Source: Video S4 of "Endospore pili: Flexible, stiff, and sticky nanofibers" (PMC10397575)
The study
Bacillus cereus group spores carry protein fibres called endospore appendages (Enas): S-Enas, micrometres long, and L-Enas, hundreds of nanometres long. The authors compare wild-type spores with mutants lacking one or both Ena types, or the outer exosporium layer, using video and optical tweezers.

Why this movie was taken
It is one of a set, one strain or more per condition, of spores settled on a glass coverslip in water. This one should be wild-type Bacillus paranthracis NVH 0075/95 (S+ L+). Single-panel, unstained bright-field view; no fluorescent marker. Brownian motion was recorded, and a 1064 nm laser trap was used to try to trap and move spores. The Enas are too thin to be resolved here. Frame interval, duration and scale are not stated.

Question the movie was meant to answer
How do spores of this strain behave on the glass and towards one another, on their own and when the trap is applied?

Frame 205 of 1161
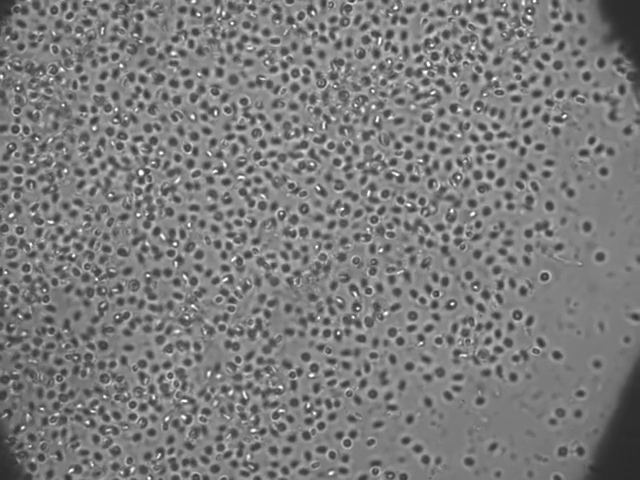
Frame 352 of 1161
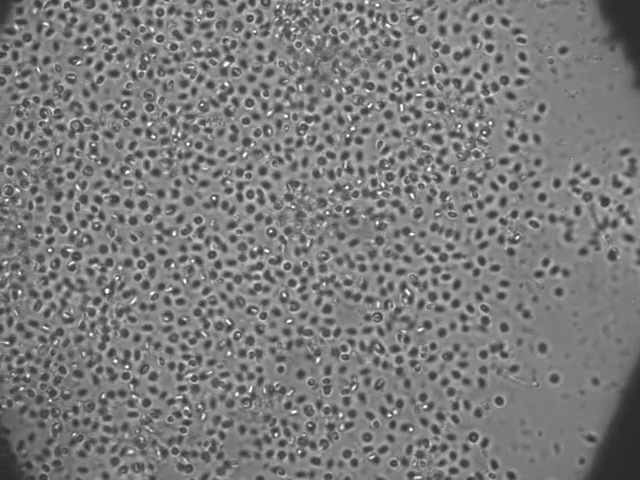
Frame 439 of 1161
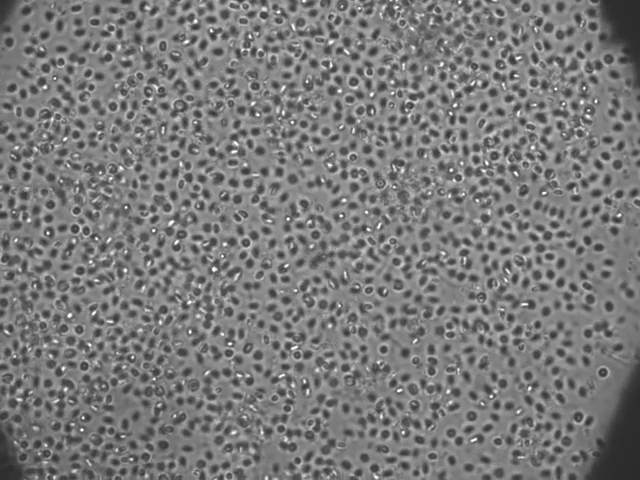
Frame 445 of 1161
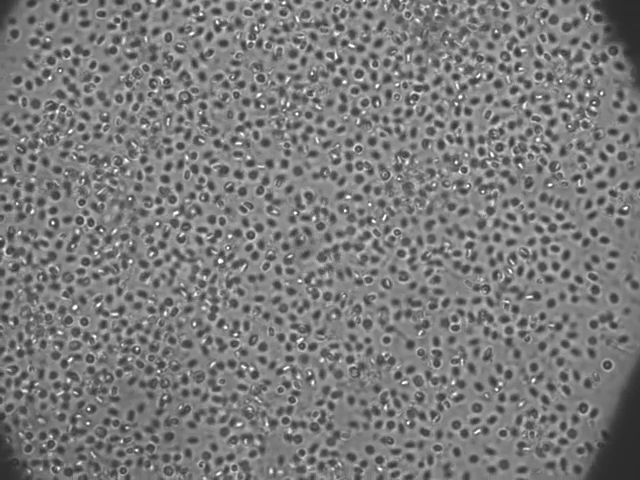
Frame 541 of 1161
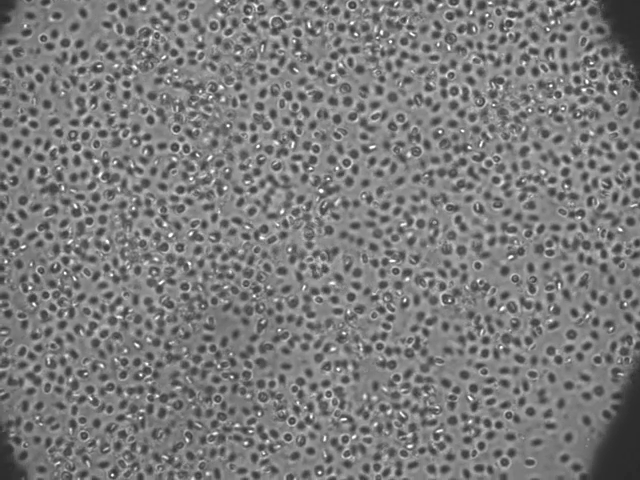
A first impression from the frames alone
Attachment that resists thermal kicks gives way to the trap and seems to re-form quickly. In the frames, resting spores stay in place, yet single spores are held at the focus while the layer passes by several body lengths (clearest at 145-177, 495-531 and 1049-1061). The spore that leaves the focus near frame 1099 rejoins the layer and is as still as its neighbours within tens of frames. Permanent gluing would prevent capture, and no attachment would leave the released spore diffusing. A weak, sliding or quickly re-formed bond fits, but the release is a single case and the laser state at that time is unknown.

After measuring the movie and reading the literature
Laser pulls resting spores; quick re-sticking not seen
A laser trap can pull a resting wild-type Bacillus spore out of its settled layer, much as the authors already report, but the one spore let go at the end of the movie moved more than nearly all its neighbours instead of quickly sticking again.

Two tests the claim needs cannot be run here: there is no laser record, and there is only one release. The bond itself is therefore untested.

A dense layer of wild-type spores is carried past a fixed laser focus by a moving stage. The capture half of the finding holds. Something at the focus repeatedly fails to move with the layer: coherence is 0.42 there and 0.96-0.97 at six of six control points, with 15 lab-stationary episodes against 0-1 at each of eight control points. Holding is intermittent, and one of the first reader's three windows (1049-1061) is visible but falls below my threshold.

Were captives at rest first? I traced one of the 15. Over frames 111-135 its variance lay within its neighbours' interquartile range, near the upper end; it then jumped about 5 px towards the trap and was held by frame 147. So at least one resting member of the layer was taken. That does not prove a bond, since resting spores jiggle in small cages and crowding could also hold them. The other captives may have been loose spores on top.

The re-forming half is contradicted in the one case available. Over frames 1111-1161 the released spore's variance is 2.13 px2 against a control median of 0.096, the 99.6th percentile of 258, and its mean squared displacement climbs to 9.6 px2 at lag 32 where controls stay near 0.25. A second tracker puts it at the 91st-100th percentile, though with weak matches. Nearby spores are agitated too, and by eye the object is a stack that comes apart, with an elongated body appearing beside it, so some of the motion is tipping. I infer that the laser was switched off and the stack relaxed. Still, the spore moves only a few pixels, and slower re-tethering is neither shown nor excluded.

Capture is not special to wild type: 19 episodes occur without Enas and seven with L-Enas only. The wild-type layer is steadier than the no-Ena layer away from the trap, but density differs, and the L-Ena-only layer is steadier still.

The source paper already states that 71% of wild-type spores were immobilised yet could be moved, hence tethered, citing this video, and Figures 3 and 4 show pulling and stepwise detachment. A later paper repeats this, and tethers that detach and re-attach are published for other bacteria. What is supported is known; what would be new is not supported.

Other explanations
1. Weak bond that re-forms within tens of frames (first reader): 0 of 1 releases support it; no plateau in MSD over 50 frames. For it: displacement is only a few px, so the spore does stay in the layer. About 8%.
2. Captives were loose spores lying on the layer, never attached. For: some captives sit in another focal plane, and 14 of 15 were not traced back. Against: the traced one rested with the layer. About 35% for some captives, 20% for the traced one.
3. Stillness comes from crowding and settling alone. The S-L- layer rearranges even far from the trap (34-50% of patches at 10-70 px) while wild type shows 6-14% beyond 30 px; this favours tethering, but density differs and the S-L+ layer is steadier still (0-5% at 30-70 px). About 30%.
4. The laser stays on and agitates the spores near the focus at the end. For: agitation is local. Against: the released spore sits about 10 px from the focus and is not drawn back, whereas the one at 139 was drawn in from 16 px. About 10%.
5. Camera dirt mistaken for a captive: rejected; the object changes focus and leaves. Under 2%.

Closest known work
PMC10397575 (source, opened at passages), nearest: same strain, trap and video; same conclusion that resting wild-type spores are tethered and can be moved. It gives no release kinetics in the passages read.
PMC12628813 (opened at passages): repeats that wild-type spores 'could be moved along a surface, but not lifted off'; its own tests are bulk adhesion.
PMC5491521 (opened at passages): eight strains of other bacteria on glass adhere by multiple tethers that detach and re-attach, from confined Brownian motion and AFM; same proposed mechanism, but no spores and no trap release.
PMC4256016 (abstract only): yielding elastic tethers in E. coli.
Left as new: only one released spore that did not settle within 50 frames, which is too little to count as a finding.

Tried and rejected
Fixed dirt at the focus (rejected). One captive carried throughout (not supported: captives change). Absolute comparison with free diffusion: not possible, as frame rate and scale are not known. Automatic peak detection missed the released spore, so it was tracked from a hand-set centre. Before 1107 that tracker locks onto another spore, so only 1111-1161 is used. Checks gave no data. The path-disturbance test shows no clear trap track in S-L-, where the layer moves everywhere, so it cannot compare yield between strains.

